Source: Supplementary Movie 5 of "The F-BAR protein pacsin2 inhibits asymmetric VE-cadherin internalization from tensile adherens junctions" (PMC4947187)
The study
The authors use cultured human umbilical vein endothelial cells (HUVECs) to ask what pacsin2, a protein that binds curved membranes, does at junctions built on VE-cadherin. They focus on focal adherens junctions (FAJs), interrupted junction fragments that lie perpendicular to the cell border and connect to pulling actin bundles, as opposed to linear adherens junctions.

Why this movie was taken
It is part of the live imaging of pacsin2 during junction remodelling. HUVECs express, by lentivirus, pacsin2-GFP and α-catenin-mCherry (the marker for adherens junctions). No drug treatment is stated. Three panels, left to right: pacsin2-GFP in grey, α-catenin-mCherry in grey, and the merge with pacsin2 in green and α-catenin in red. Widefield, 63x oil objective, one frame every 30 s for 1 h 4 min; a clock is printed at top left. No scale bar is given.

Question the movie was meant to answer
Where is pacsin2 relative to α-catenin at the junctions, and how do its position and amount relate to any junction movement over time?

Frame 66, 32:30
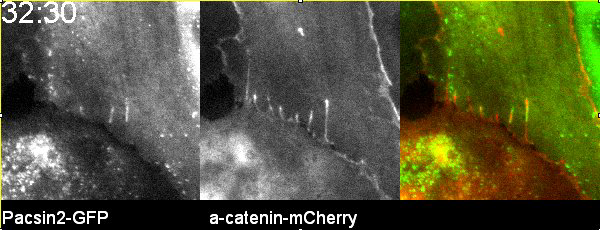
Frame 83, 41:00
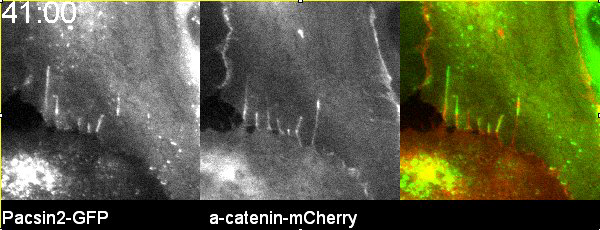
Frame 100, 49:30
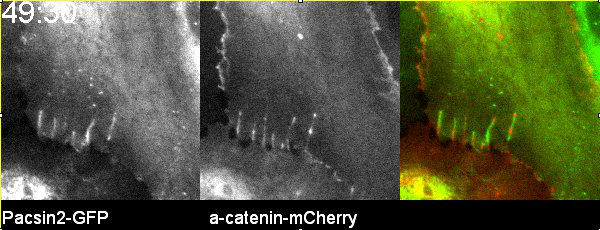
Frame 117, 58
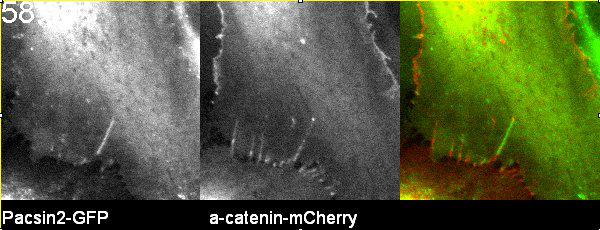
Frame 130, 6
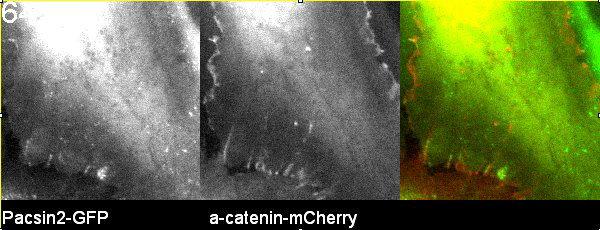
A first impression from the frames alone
Coated FAJs may be leader-cell membrane fingers engulfed by the follower, and their breakage may leave a junction piece inside the follower. Seen: the coated α-catenin streaks run into the strip, which is drawn after the left cell, so they lie at the leader's rear and inside the follower's territory. In two of them α-catenin thins along the shaft under a strong pacsin2 coat and is left as an inner spot and an outer piece. The coat then goes and the inner spot stays within the strip's outline. Known: in HUVECs, VE-cadherin fingers from a leader's rear are engulfed by the follower, and F-BAR proteins favour invaginated membrane such as the follower's sleeve around a finger. Inference: pacsin2 coats the follower's sleeve, and finger failure could pinch off junction membrane, possibly including leader membrane, in a trans-endocytosis-like transfer. The movie cannot show which cell owns the remnant.

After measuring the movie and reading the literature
Stretched junction fingers thin; one leaves a piece
Where one vessel-lining cell pulls away from its neighbour, 2 of 2 traced junction streaks coated by a membrane-bending protein thinned and 1 of 2 left a separate dot within the neighbour's outline, but whose membrane the dot contains was not tested and the authors' own model already draws the proposed finger-in-sleeve shape.

What decides the proposal, whether the remnant holds leader membrane and is sealed, cannot be tested here: both cells express both markers, imaging is widefield, and the one mosaic movie gave no leader signal in the follower's streaks (-0.65 ± 0.15 grey levels, with limited sensitivity).

When one endothelial cell pulls away, junction streaks reach into the cell left behind. The first reader proposed that these are leader fingers wrapped by the follower, that pacsin2 lines the sleeve, and that breakage leaves junction inside the follower.

In 2 of 2 traced streaks α-catenin thins under a pacsin2 coat; 1 of 2 parts. On the slanted streak, mid-shaft α-catenin falls from 72 to 18 grey levels (frames 86-98) while the coat stays strong; the coat collapses from 122 to 14 (frames 101-107), and α-catenin reaches background (6.5 ± 3.7) near frame 116. An inner spot persists to frame 130, almost stationary, well inside the strip's outline in projection. Against a simple break, the outer piece could not be followed after frame 122, and some pacsin2 reappears at the inner end. The long streak thins to about 20 but remains beaded and above background: not shown broken.

The geometry is very likely right but not new. Figure 10 of the source paper draws a finger of the pulling cell in an invagination of the other, pacsin2 on the latter. Movie 4 and Fig. 3d show a one-sided coat. Later electron microscopy of PACSIN2-positive junctions resolves a wrapped leader invagination. Movie 7 is suggestive: GFP runs from the pulling cell along p120 fingers, though follower coat could explain it.

Pieces left behind are also known. Movie 11 and Fig. 8a show α-catenin fragments in the follower, internalised once pacsin2 leaves; by eye, Movie 8 has fragments with the R50D mutant, without a coat. EHD4-depleted junctions elongate until they break, and dynamin-2 with SNX9 arrives mid-junction at internalisation.

For VE-cadherin vesicles generally, the source paper found 81% the cell's own and 9% from the neighbour; trans-endocytosis in HUVECs is established independently. In the passages I read, nobody links transfer to breakage of a coated finger. That link remains an untested idea with one compatible event; ordinary endocytosis or an unsealed invagination fits as well. What is left as new is a timing detail, thinning before coat loss, and a mosaic experiment worth doing.

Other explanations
(1) Endocytosis of the follower's own VE-cadherin complex from the trailing end, without leader membrane (a form of the turnover above). FOR: 81% of internalised VE-cadherin vesicles intrinsic, 9% transferred (Fig. 8h); dynamin-2 and SNX9 at mid-junction during internalisation. AGAINST: the remnant is nearly immobile, first elongated, not a moving vesicle. About 0.4. (2) The remnant is still a surface-connected invagination or thin finger with α-catenin below detection. FOR: the long streak keeps a beaded residual; low-contrast widefield; pacsin2 reappears at the inner end (41-49, frames 122-128). AGAINST: the slanted shaft reaches null. About 0.35. (3) Leader retraction fibre above or below the strip, not enclosed. Projection cannot exclude it; the shaft coat argues against. About 0.05. (4) Focus, bleaching or tracing artefact. The inner spot stays bright while the shaft dims, and the coat is bright on the same traced line. Less than 0.05.

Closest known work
Nearest opened: PMC4947187 (source): finger-in-sleeve model, one-sided pacsin2, internalisation after coat loss, 9% transfer; does not link transfer to a broken finger. PMC8110786 (passages opened): without EHD4 junctions elongate until they break and vesicles accumulate; here one streak parts without knockdown, with a coat during thinning. PMC13404086 (passages opened): leader invagination wrapped by the follower in PACSIN2-positive junctions, ring-like necks, SNX9/dynamin-2 at mid-region; no leader-membrane test of vesicles in the passages read. PMC3946293 (passages opened): VE-cadherin trans-endocytosis in HUVECs, not tied to pacsin2 or finger breaks. PMC6159904 (Hayer 2016, engulfed cadherin fingers): not open; known only through its citation in PMC13404086. Left as new: only the timing detail in 2 streaks (one parting), plus an untested link from breakage to transfer.

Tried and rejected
Leader pacsin2-mCherry in follower GFP streaks, Movie 4: ridge minus flank -0.65 ± 0.15 grey levels over 38 frames against GFP contrast 76.9. Negative for leader signal, but follower-only regions were selected by low mCherry, thin fingers may fall below the display floor, and sensitivity to a thin finger was not shown; weak evidence either way. Fragment counts in Movie 11 stay 4-7: pieces present, no rise. Reference-spot drift tracking failed. Full breakage of the long streak rejected. The slanted outer piece could not be followed after frame 122 (10-17). Movie 7 GFP on p120 fingers cannot separate leader cytoplasm from follower coat.

